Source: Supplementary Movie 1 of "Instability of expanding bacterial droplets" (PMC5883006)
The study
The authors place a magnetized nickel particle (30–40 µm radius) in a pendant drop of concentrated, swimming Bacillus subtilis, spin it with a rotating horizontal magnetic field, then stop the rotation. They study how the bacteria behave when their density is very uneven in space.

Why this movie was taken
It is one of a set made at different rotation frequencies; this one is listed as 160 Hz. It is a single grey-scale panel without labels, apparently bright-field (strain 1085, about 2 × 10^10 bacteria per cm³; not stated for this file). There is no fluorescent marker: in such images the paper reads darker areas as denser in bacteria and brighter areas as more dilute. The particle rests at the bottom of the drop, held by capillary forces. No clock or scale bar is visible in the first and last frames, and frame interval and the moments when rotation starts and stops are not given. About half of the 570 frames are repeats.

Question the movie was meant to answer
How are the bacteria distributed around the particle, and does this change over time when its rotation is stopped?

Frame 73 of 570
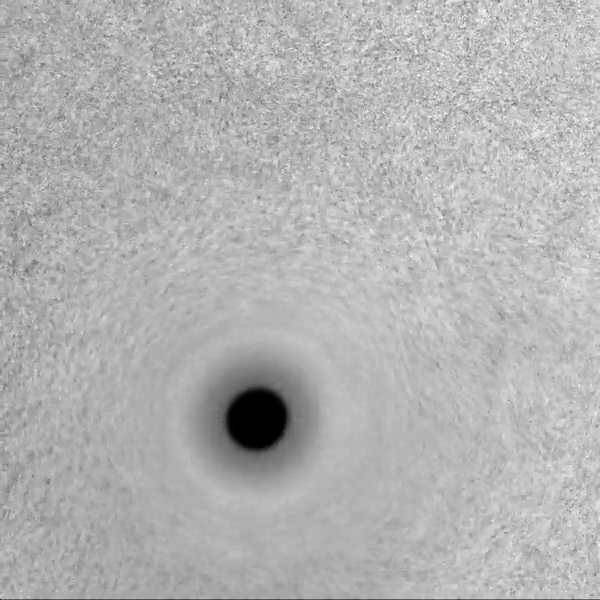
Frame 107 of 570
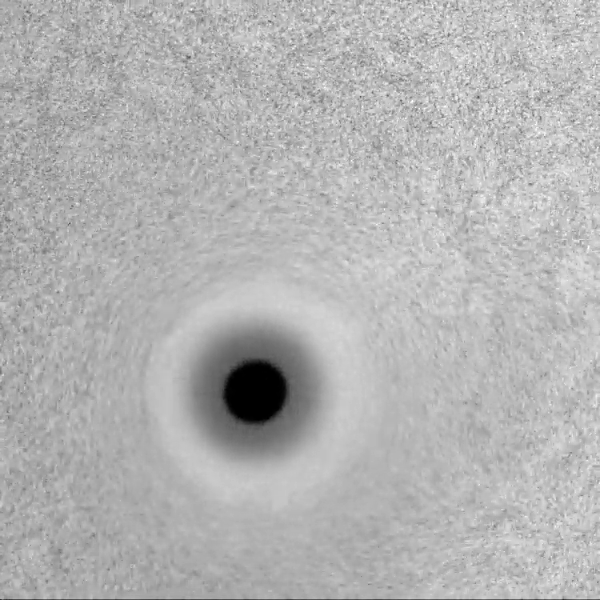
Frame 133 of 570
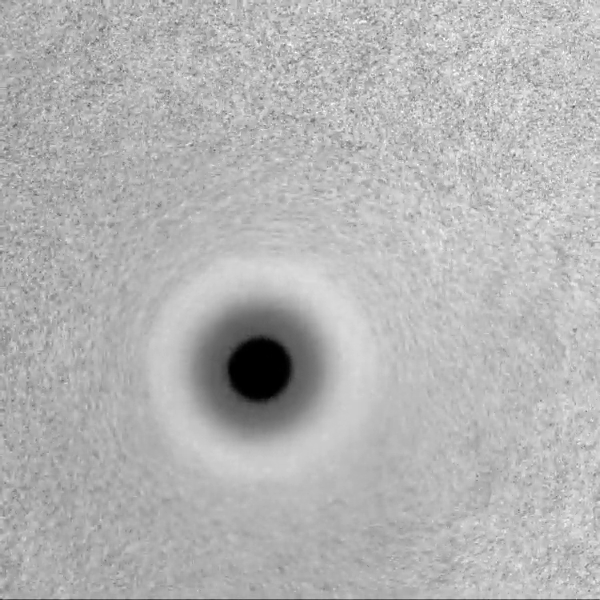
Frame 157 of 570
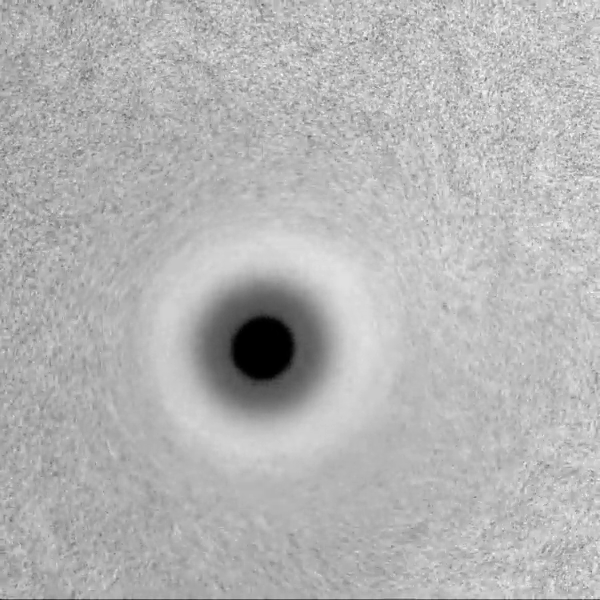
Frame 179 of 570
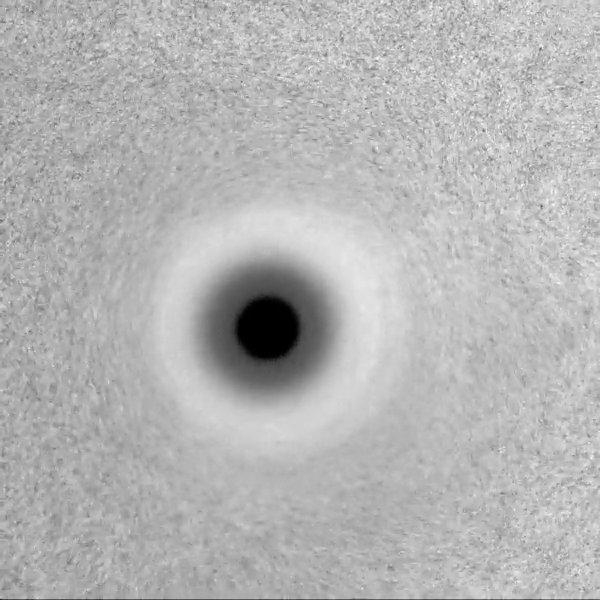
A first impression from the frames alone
Spin moves the particle to a new resting place, and it returns after the stop with a speed that first increases. Seen: the particle barely moves just after spin-up (about half a radius between frames 17 and 65). It then travels nearly two radii between frames 82 and 147 and almost settles after about frame 195-219, around when the halo stops darkening. After the stop it heads back toward its starting place: about half a radius by frame 489, then about one radius in each later note interval, although those intervals are shorter. Established: an overdamped object relaxing in a simple well should slow as it nears the minimum. Inference: the packed bacteria may change the drag or push on the particle, so that drift grows as the halo builds and return speeds up as the halo disperses. Alternatives are a field-gradient force, rotation near a curved free surface, or background flow.

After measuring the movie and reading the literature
Spinning shifts the particle; it slides back later
A magnetic bead spun inside a drop of swimming bacteria moves to a new spot and, once the spin stops, starts away slowly and speeds up; in the paper's other two movies this does not follow the build-up or dispersal of the packed bacteria around it, and the cause, perhaps the magnet and the drop surface, is untested.

The decisive tests, the same spin and stop without bacteria or with the spin reversed, are not in the paper's movies. What follows separates what is seen from what is guessed.

Seen: the particle does move. Tracked in every frame, it travels about 155 px (five radii) during spin and about 95 px back after the stop. Outward speed doubles from about 0.45 to 0.93 px/frame, then collapses at frames 181-220; return speed climbs from 0.3 to 1.2 px/frame and eases off. After the stop the dispersing cloud and cleared zone lag far behind and the surroundings are nearly still. Two details need correcting: the unspun particle was already drifting, so frame 1 was no resting place, and the return is sigmoid and stops 67 px short.

A slow start after the stop appears in 3 of 3 bright-field movies, though the 400 Hz particle first darts sideways. The delayed outward drift appears in only 1 of 2.

The bacterial explanation does not survive the other movies. At 400 Hz the particle runs fastest, about 3 px/frame, as spin begins and slows as the halo darkens, the reverse of the main movie (Spearman -0.89 against +0.69); late in its return it slows while the halo still fades. At 40 Hz there is scarcely a halo, yet the particle accelerates to a similar peak, 1.2 px/frame. A lag ordered by halo size vanished when lag was measured by total speed or path length.

The settling "when the halo stops darkening" coincides, in 2 of 2 movies, with the vortex falling to about half. In the main movie far bacterial motion keeps its pace, so playback is not the reason; at 400 Hz that is not excluded. A lowered frequency or loss of synchrony would fit the paper's linear vortex-frequency plot.

Guessed, about even odds: an uneven or residual magnetic field shifts a heavy particle on a shallow film surface, and it slides away when released. Spinning end positions lie 33-50 px from the image centre in 3 of 3 movies. Against this, the approach is indirect, the 400 Hz particle lingering 74-80 px away, the main one moving back outward, the two coordinates of the 400 Hz return relax at different rates, and the slow start is unexplained.

The paper's text and five figures do not mention the translation. Its predecessor says gravity keeps the particle around the nadir. Particles that translate magnetically at liquid surfaces are known. The remaining novelty is a measurement from three movies: a caution, of low biological interest.

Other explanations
(A) Packed bacteria set drag or push (the reader's reading), about 10% as main cause. For: main movie, speed against halo darkness Spearman +0.69 in spin, -0.79 after the stop; Movie 3 after the stop -0.85 (trends in time, weak, and Movie 3's halo change is only 12 grey levels). Against: Movie 2 in spin -0.89, fastest (about 3 px/frame) before a halo exists; Movie 2 return overall +0.21 and late +1.00, slowing while the halo fades; Movie 3 speeds up 0.53 to 1.13 with hardly any halo; Movie 2 drifts 0.3-0.4 px/frame before spin or halo. A partial contribution to drag is not excluded.
(B) Stage, camera or operator re-centring: below 5% for the return (cloud, clear zone and background stay). For the outward move about 10%: the halo travels with the particle and background flow is dominated by the vortex; the fixed-pattern test was inconclusive.
(C) Flow carrying the particle, about 10%: mean flow in the imaged layer after the stop is mostly below 0.2 px/frame, up to 0.45 px per two frames near the Movie 2 particle; other depths unseen.
(D) Rotation-translation coupling near the curved surface, about 15-20% for the outward path: curved path in Movie 2, corner in the main movie; it cannot act after the stop.
(E) Halved vortex explains the settling better than halo saturation, 2 of 2 movies: main 181-220; Movie 2 at 221-241, 10 px jump per two-frame step, r=250 shift 18-19 to 7 and halo radius 97 to 80 px. The paper's Fig. 4b has vortex speed linear in frequency, so a frequency cut or loss of synchrony fits. Against: in Movie 2 far-texture correlation also rises (0.32-0.38 to 0.41-0.48), so a playback change is not excluded there; in neither movie is the order of cause known.

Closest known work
Nearest opened: PMC4814579, same group, same kind of nickel particle, pendant drop and Helmholtz coils at 2-40 Hz; says gravity keeps the particle around the nadir and the field is uniform; lists a killed-cell movie (not available here); no translation in the passages read. Left as new: only the measured shift and slow-start departure, in 3 movies, without a cause. PMC10609515 (opened): magnetic particles at an air-water interface rotate and translate under switched electromagnets without bacteria, with field gradients named as the translating force; no release and return. PMC8280771 (opened): contact-angle hysteresis resists particle rotation at an interface; no drift. PMC5883006 (opened): the source. PMC5995853 and PMC10336088 seen only in search results, not opened.

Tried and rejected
Repeated or spliced frames: no exact repeats in the decoded file. Camera or stage motion: fixed-pattern test inconclusive; optical flow and cloud position argue against it after the stop. Frame-rate change near frame 200: rejected in the main movie, not in Movie 2. Threshold bias of the centroid: apparent radius changes by about 4 px against 90-157 px of travel. Lag ordered by halo size: rejected, depends on definition. Speed in micrometres per second: not computed, frame interval not given. Optical flow at inner radii is aliased and was not used. Cell-free, killed-cell and reversed-spin tests: cannot be run.

